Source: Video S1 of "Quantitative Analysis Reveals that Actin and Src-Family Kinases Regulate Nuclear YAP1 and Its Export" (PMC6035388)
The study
The authors use photobleaching and mathematical modelling to measure how the transcriptional regulator YAP1 moves and binds in normal (NF1) and cancer-associated (CAF1) mouse mammary fibroblasts.

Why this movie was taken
It is a control for the fluorescence recovery after photobleaching (FRAP) method, using two proteins other than YAP1. Top row: a CAF1 cell expressing H2B-GFP (GFP-tagged histone). Bottom row: a CAF1 cell expressing EGFP alone. Left: greyscale fluorescence; right: the same images in pseudocolour (apparently blue low, red high). The circle, white or red, appears to mark the bleached region in the nucleus. By the methods, three images precede a 2.9 s bleach at maximum laser power, then images follow every 60 ms. The printed clock runs from 0.00 to 17.79 s and appears to include the bleach. Confocal, 63x objective. Scale bar 4 µm.

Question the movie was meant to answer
After bleaching a small nuclear region, does fluorescence return there, how quickly, and how do the two proteins compare?

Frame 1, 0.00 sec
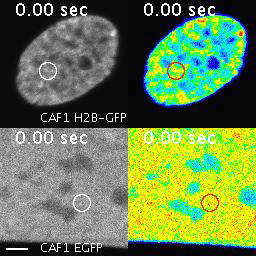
Two fibroblast nuclei are in steady state before bleaching, each carrying a GFP reporter with a very different relationship to chromatin. H2B is a core histone, and most of it is wrapped with DNA into nucleosomes and exchanges slowly; in HeLa cells only 37% of bleached H2B-GFP had returned after 1.5 h (PMC3049323). H2B-GFP therefore reports chromatin itself. Here it fills an oval nucleus in an uneven mesh, denser in patches and along parts of the nuclear edge, with a sparse round area that is probably a nucleolus; the cytoplasm is essentially dark.

EGFP alone has no known chromatin partner and, at about 27 kDa, is small enough to pass nuclear pores. It spreads almost evenly up to a sharp boundary, probably the cell margin, with no obvious nuclear outline. The dimmer patches hold roughly 30% less EGFP than their surroundings and are probably nucleoli or other dense structures that leave less room for it.

Neither circled region, about 3 µm across, has been bleached: the H2B-GFP one lies over somewhat denser chromatin, and the EGFP one matches its surroundings. This steady signal cannot reveal mobility, because bound molecules and rapidly exchanging ones can look equally steady. Bleaching destroys fluorescence locally and mostly irreversibly, so any return should come from unbleached molecules moving in. The pair should therefore bracket the method, with chromatin binding at one extreme and nearly free diffusion at the other.

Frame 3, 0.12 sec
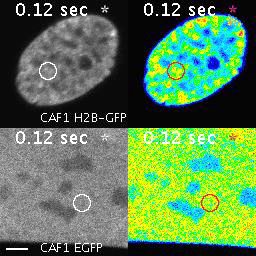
Neither protein has been locally bleached yet, so both cells still show their pre-bleach distribution. This is the third image, matching the last of the three baseline scans, and the asterisk probably marks the bleach that follows. H2B-GFP keeps the same dense patches, bright spot at the nuclear edge and nucleolus-like gap, as expected because chromatin domains barely move in 0.12 s.

EGFP still fills the circle to the level around it. The areas that partly exclude it stay in place, with only noisy changes at their edges, so they are probably structures that persist while EGFP molecules move around them.

The EGFP signal has already fallen by 8–10% across the whole field in two scan intervals, including outside the circle, whereas H2B-GFP lost only about 2%. A loss shared by the whole field is not protein leaving the region. It probably means that the imaging light is harsher on the EGFP cell; GFP can also enter a short-lived dark state at the start of scanning (PMC4169462), and a drift in laser output is possible. Later recovery therefore needs to be judged against unbleached parts of the same cell.

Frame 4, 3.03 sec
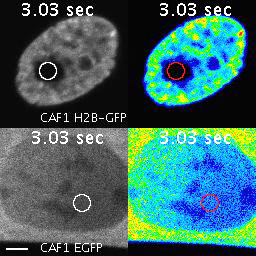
The bleach separates the two proteins by mobility. H2B-GFP stays where it was hit: the circle is nearly black with a dim halo, while chromatin farther away keeps its pattern and most of its signal. Histones locked in nucleosomes could not be replaced within 2.9 s. The halo is probably the beam's outer light accumulating damage, though a small mobile H2B pool could contribute.

EGFP leaves no distinct hole. Instead the whole nucleus has dimmed, by about half in and beyond the circle and by about a quarter at its far end, because molecules kept diffusing through the beam and bleached ones spread out. In other nuclei EGFP diffuses at roughly 20–90 µm²/s (PMC2660426), so it can travel 15 µm or more in this time.

The cytoplasm stays bright, so the nuclear envelope now stands out: pores pass EGFP far more slowly than it mixes inside. The dim patches turn out to lie within the nucleus. They are most likely nucleoli, which largely exclude EGFP in other cells, whereas even dense chromatin does not (PMC2660426). The circle's recovery will therefore be capped by a depleted nuclear pool.

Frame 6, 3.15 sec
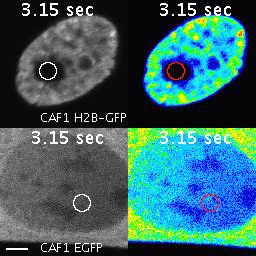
Bound and free protein now behave differently in the first moments of recovery. H2B-GFP shows no return: over 0.12 s the bleached circle stays black and its dim halo keeps its outline, as expected if nearly all the histone there is held on DNA. A freely diffusing pool could have crossed about 3 µm in this time, so the unchanged halo modestly favours stray bleaching light over mobile H2B, though the interval is short.

EGFP shows no separate recovery in the circle either, but for the opposite reason. At the diffusion rates cited earlier, a region this size should refill within tens of milliseconds, so the local exchange was probably mostly over by the first image. What remains is a gradient along the nucleus, which is more than 20 µm long, and it has begun to shrink: the far end is about 7% dimmer while the depleted side holds steady. Some of that fall is shared by the cytoplasm, which loses about 4%, so scanning contributes, but the extra loss fits bright molecules leaving the far end as bleached ones arrive. The cytoplasm remains brighter, so the envelope still limits resupply.

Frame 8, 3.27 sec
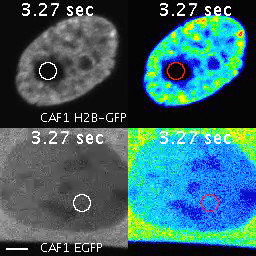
EGFP keeps evening out along its nucleus while H2B-GFP stays still. H2B-GFP remains missing from the bleached circle, and the dim halo has neither filled nor spread about 0.24 s after the first post-bleach image. Freely moving histones would have begun to blur that edge by now, so the persistent halo adds a little support for stray bleaching light acting on chromatin-bound H2B.

EGFP in the circle still matches the nucleoplasm beside it, so the remaining imbalance spans the whole nucleus. The change since the previous frame is small beside the scan-to-scan noise, but the gradient is now about a quarter smaller than just after the bleach. So far nearly all of this is dimming of the far end, the direction expected as bleached and fluorescent molecules mix; a rise on the depleted side is not yet clear. The cytoplasm stays brighter, so exchange through the pores has not visibly caught up.

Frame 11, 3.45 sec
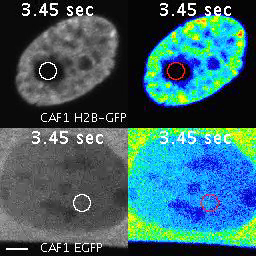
EGFP goes on mixing along the nucleus, and H2B-GFP does not move. H2B-GFP remains absent from the circle, its halo still unfilled about 0.42 s after the first post-bleach image, so no sizeable mobile histone pool is apparent.

EGFP in the circle still matches its surroundings. About a third of the gradient along the nucleus has now gone: the far end has kept dimming and the depleted side may have started to brighten slightly, although single scans are noisy. Loss at one end with no matching loss at the other is what diffusion predicts and uniform fading does not.

The dim nuclear patches are informative because they do not fill. At the diffusion rates cited earlier, EGFP should cross a few micrometres in roughly 0.1 s or less, so a deficit caused by bleaching would have faded. They also preceded the bleach and keep about the same contrast with the nucleoplasm, roughly 30% below it, so they are probably nucleoli that hold less EGFP at equilibrium while molecules continue to exchange.

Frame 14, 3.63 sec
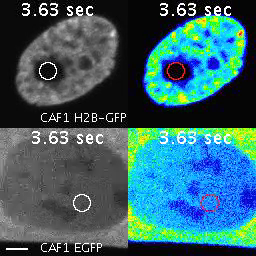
EGFP is redistributing along its nucleus from both ends, while H2B-GFP stays put. H2B-GFP stays absent from the circle about 0.6 s after the first post-bleach image, and the chromatin pattern around it holds its shape. The chromatin in the circle has probably not been removed: bleached histones should still occupy their nucleosomes and block fluorescent replacements until they exchange. That differs from the round nucleolus-like gap, which was already poor in H2B before the bleach.

The EGFP gradient is now a little over half its size just after the bleach. The far end has lost about 16% of its signal and the depleted side, including the circle, has gained about 5%. That gain comes while the cytoplasm is fading by about 7%, so scanning cannot produce it; fluorescent molecules must be arriving from the brighter end. The circle follows the nucleoplasm around it, and the cytoplasm stays brighter across the envelope, so pore exchange is still much slower than mixing inside the nucleus.

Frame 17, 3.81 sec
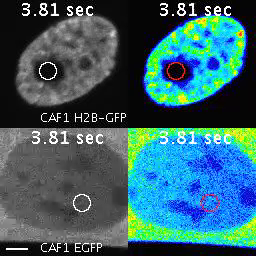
EGFP continues to level out along its nucleus, and H2B-GFP shows no change over this 0.18 s. H2B-GFP is still absent from the circle about 0.8 s after the first post-bleach image, with the halo unfilled and the surrounding chromatin pattern in place. This fits histones whose exchange from nucleosomes, rather than travel through the nucleus, limits recovery.

EGFP remains level across the circle and the adjoining nucleoplasm, with the far end of the nucleus still somewhat brighter. About half of the gradient has gone since the first post-bleach image, although the step from the previous frame is small and only the trend over many scans shows it. Small dim spots at the far end look distinct now but fade in and out between scans, and they were already present before the bleach, so they are not a new response. They lie well away from the bleach and are probably small nucleoli that partly exclude EGFP. The brighter cytoplasm shows that supply through the pores still lags.

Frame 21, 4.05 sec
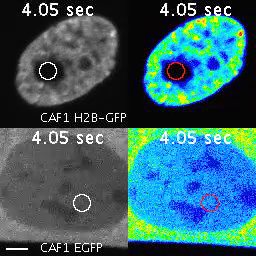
EGFP has by now lost most of its gradient along the nucleus, while the unfilled H2B-GFP circle sets a rough limit on histone exchange. The H2B-GFP circle is still nearly black about 1 s after the first post-bleach image. If a return of about a tenth would be visible, most H2B there must stay bound for at least some ten seconds on average, consistent with the much slower exchange known from other work.

EGFP in the circle still matches the nucleoplasm beside it, and the far end of the nucleus stays slightly brighter. About 60% of the gradient has gone within 1 s: the far end has lost about a fifth of its signal and the depleted side has gained about 8% in spite of the general fading. That implies mixing across the whole nucleus in roughly a second, as expected for a protein that hardly binds. The small dim spots at the far end keep reappearing in the same places, which supports fixed structures that partly exclude EGFP rather than noise. The cytoplasm remains brighter across the envelope.

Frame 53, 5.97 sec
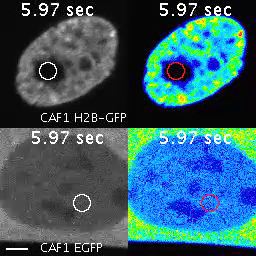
EGFP has now nearly finished mixing along the whole nucleus, while H2B-GFP stays fixed where it was bleached. The far end of the EGFP nucleus has dimmed almost to the level of the depleted side, and only about 15% of the gradient is left 2.9 s after the first post-bleach image. The decline so far follows a time constant of about 1.2 s. For a nucleus more than 20 µm long, that suggests diffusion at roughly 45 µm²/s, close to the 50 µm²/s average measured for EGFP in other nuclei (PMC2660426), though the geometry makes this a rough estimate.

The depleted side has stopped gaining, because fading by the repeated scans now offsets what still arrives. The nucleus stays dimmer than the cytoplasm, so passage through pores is now clearly the slow step. The dim patches persist after mixing, which strengthens the case for structures that partly exclude EGFP.

The H2B-GFP circle is still nearly black and its halo unfilled. By the same one-tenth criterion, average binding must last at least about half a minute.

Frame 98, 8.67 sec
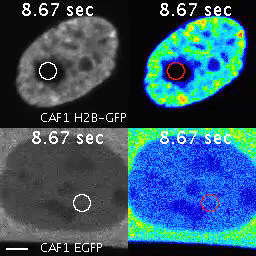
EGFP is now uniform through its nucleus within the noise, and the whole pool is dimming, while H2B-GFP remains fixed. About 5.6 s after the first post-bleach image, hardly any of the bleach gradient should be left, so mixing cannot explain the loss. Import from the brighter cytoplasm should raise the nuclear signal, yet it has fallen by about a tenth since the previous frame, against about 4% in the cytoplasm. The likeliest cause is bleaching by the repeated scans, outpacing resupply through the pores. The nucleus probably fades faster because it is nearly closed, whereas the cytoplasm can be topped up from parts of the cell outside the scanned field. The circle falls in step with the nucleoplasm, as expected for EGFP that exchanges freely with it, and the evenness argues against continued loss at the bleached spot.

H2B-GFP shows no return into the circle or its halo, and the surrounding chromatin keeps its pattern. By the one-tenth criterion, average binding must now last at least about 50 s.

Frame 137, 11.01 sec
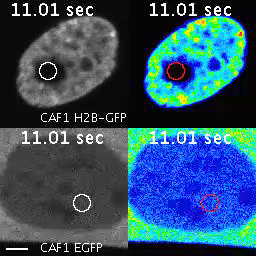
The EGFP nucleus now behaves as one mixed pool that is steadily losing fluorescence. No bleach gradient is left to measure after 8 s, and the nucleoplasm, including the circle, is evenly about 9% dimmer than at the previous frame. This supports loss to the repeated scans rather than redistribution. The cytoplasm has lost only about 2% and is now about twice as bright as the nucleus, so the step at the envelope is growing rather than closing. In other cells a bleached nucleus regains its EGFP through the pores within about 5 min (PMC2843706), so the few percent due by now could be hidden by scan bleaching. The cytoplasm may also be partly replenished from outside the scanned field, an advantage the enclosed nucleus lacks.

H2B-GFP still shows no return to the circle or halo, and the surrounding chromatin domains hold their places. By the one-tenth criterion, average binding must now last at least about 75 s, so the empty circle cannot be explained by slow travel through the nucleus.

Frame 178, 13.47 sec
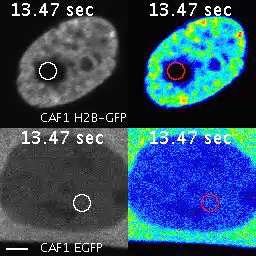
The EGFP nucleus is still one mixed pool, and it has dimmed by a further 8% or so over this 2.5 s. The circle still matches the nucleoplasm around it, with no measurable gradient left, so the loss is not redistribution. The cytoplasm has dimmed less, by about 3%, as expected if repeated scans bleach both compartments but only the cytoplasm can draw on unscanned parts of the cell; a drift in laser output alone would have dimmed both in proportion. The step at the envelope therefore keeps widening about 10 s after the first post-bleach image, and any net import through the pores is outpaced. The dim nuclear patches flicker but keep their places, consistent with partial exclusion of EGFP.

H2B-GFP has not returned to the circle, and its halo neither fills nor blurs. The surrounding chromatin keeps its pattern, so the chromatin itself has not visibly mixed across that edge. By the one-tenth criterion, average binding must now last at least about 100 s, although a small fast-exchanging fraction below that threshold would escape notice.

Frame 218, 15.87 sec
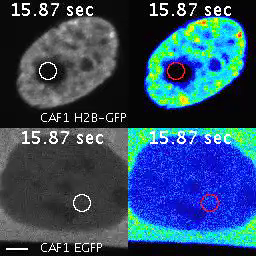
Neither protein shows a new response over these 2.4 s: H2B-GFP is still held on chromatin, and EGFP still behaves as one mixed nuclear pool that is running down. The H2B-GFP circle stays nearly black and its halo unfilled 12.8 s after the first post-bleach image. Chromatin elsewhere in that nucleus keeps its pattern and, since the bleach, essentially all its brightness, so scan bleaching is too weak to be hiding a return of a tenth. By that criterion, average binding must last at least about 120 s, assuming released histones mix away rather than rebind nearby.

EGFP in the circle matches the adjoining nucleoplasm, and both have dimmed by about another 8% against 2% in the cytoplasm. The nucleus now holds less than half the cytoplasmic signal, so net import through the pores still loses to scan bleaching. The dim patch beside the circle looks sharper now, but its contrast with the nucleoplasm is much as before, so it is probably the same partly excluding structure rather than a local loss of EGFP.

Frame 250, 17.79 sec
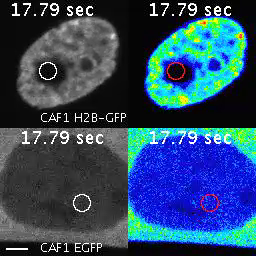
The two proteins end the movie at opposite limits of mobility, with no new redistribution in the last 1.9 s. H2B-GFP remains nearly absent from the circle 14.8 s after the first post-bleach image, and its halo is unfilled. By the one-tenth criterion, average binding must last at least about 140 s, so this movie gives only a lower limit.

EGFP in the circle stays level with the nucleoplasm, and changes in the dim patches are no larger than scan-to-scan flicker. Its local refilling finished too early to be timed. The nuclear pool has faded by about another 5% and is now a little over 40% as bright as the cytoplasm, compared with about 60% just after the bleach, so pore supply is too slow to make up for scanning. H2B-GFP outside the circle has not faded over the same number of scans, so the EGFP cell was probably imaged with harsher light.

For YAP1, a lasting hole would suggest stable binding and no hole near-free diffusion; measurable recovery would lie between.

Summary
H2B-GFP reports chromatin because most H2B is built into nucleosomes, whereas EGFP has no known partner and wanders. Before the bleach (0.00–0.12 s), both distributions were steady, though EGFP was already fading under the scans. The bleach left a nearly black hole with a dim halo in the H2B-GFP nucleus at 3.03 s, and both were still there at 17.79 s while the surrounding chromatin kept its pattern. Released histones could have crossed the circle within a second, so binding rather than travel probably prevents return.

EGFP had no distinct hole at 3.03 s. Molecules moved through the beam throughout the bleach, so the whole nucleus was depleted, by about half on the bleached side and a quarter at the far end. That gradient then relaxed with a time constant of about 1.2 s: it had halved by about 3.8 s and had mostly gone by 5.97 s. The depleted side rose while the far end fell, which fading alone cannot do. The nuclear pool then kept dimming, by about a third from 5.97 s to the end, against about 12% in the cytoplasm, so the step at the envelope widened. Repeated scanning of a nearly closed nucleus is the likeliest cause; pore supply was too slow to make up the loss.

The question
The movie answers the comparison clearly and the speeds only partly. H2B-GFP shows no visible return in the 14.8 s after the first post-bleach image: the circle is black at 3.27, 11.01 and 17.79 s, and any rise is at most about 2% of what was lost. That implies binding lasting minutes or more, in line with the 37% return after 1.5 h reported in HeLa cells (PMC3049323), but a small return could be lost in the darkest display levels.

EGFP in the circle already matches its surroundings at 3.03 s, so its local recovery finished during the bleach or before the first image, and no local half-time can be read. The later rise in the circle, about 9% by 4.5 s, belongs to mixing of the whole nucleus, whose speed suggests diffusion of roughly 45 µm²/s, close to other measurements (PMC2660426). The circle never regains its original brightness because the whole nuclear pool was depleted. The two proteins therefore bracket the method.

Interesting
1. The H2B-GFP nucleus drifts by roughly 0.3–0.4 µm, carrying the hole and nucleolus-like gap together past the fixed circle. Chromatin may be moving with the nucleus, or the stage drifted. The drift is fairly certain, its cause unknown. Fixed beads beside the cell would separate these, and registration would prevent false recovery.

2. The EGFP cytoplasm dims mostly in step with scanning: about 8% before the bleach, then about 4% in the first 0.12 s after it. Across the bleach itself it loses about 9% in the strip between the bleached side and the cell margin, but little or nothing farther away. The beam probably bleached cytoplasm above and below the nucleus, with some exchange through pores. I am moderately sure of the local loss, not of the route. The quick drops at the start of each scan series could include a reversible GFP dark state (PMC4169462). Matched bleaches in nucleus and cytoplasm, with optical sections and a neighbouring unbleached cell, would test these.

3. Patches inside the EGFP nucleus stay about a quarter to a third dimmer than the nucleoplasm before the bleach, after mixing and at the end; they look fainter late only because the whole nucleus has dimmed. They are probably nucleoli, since EGFP in other nuclei is reduced there but does not follow chromatin density (PMC2660426). Their persistence is clear, their identity inferred. Nucleolar and DNA markers, with inert probes of several sizes, would test this.

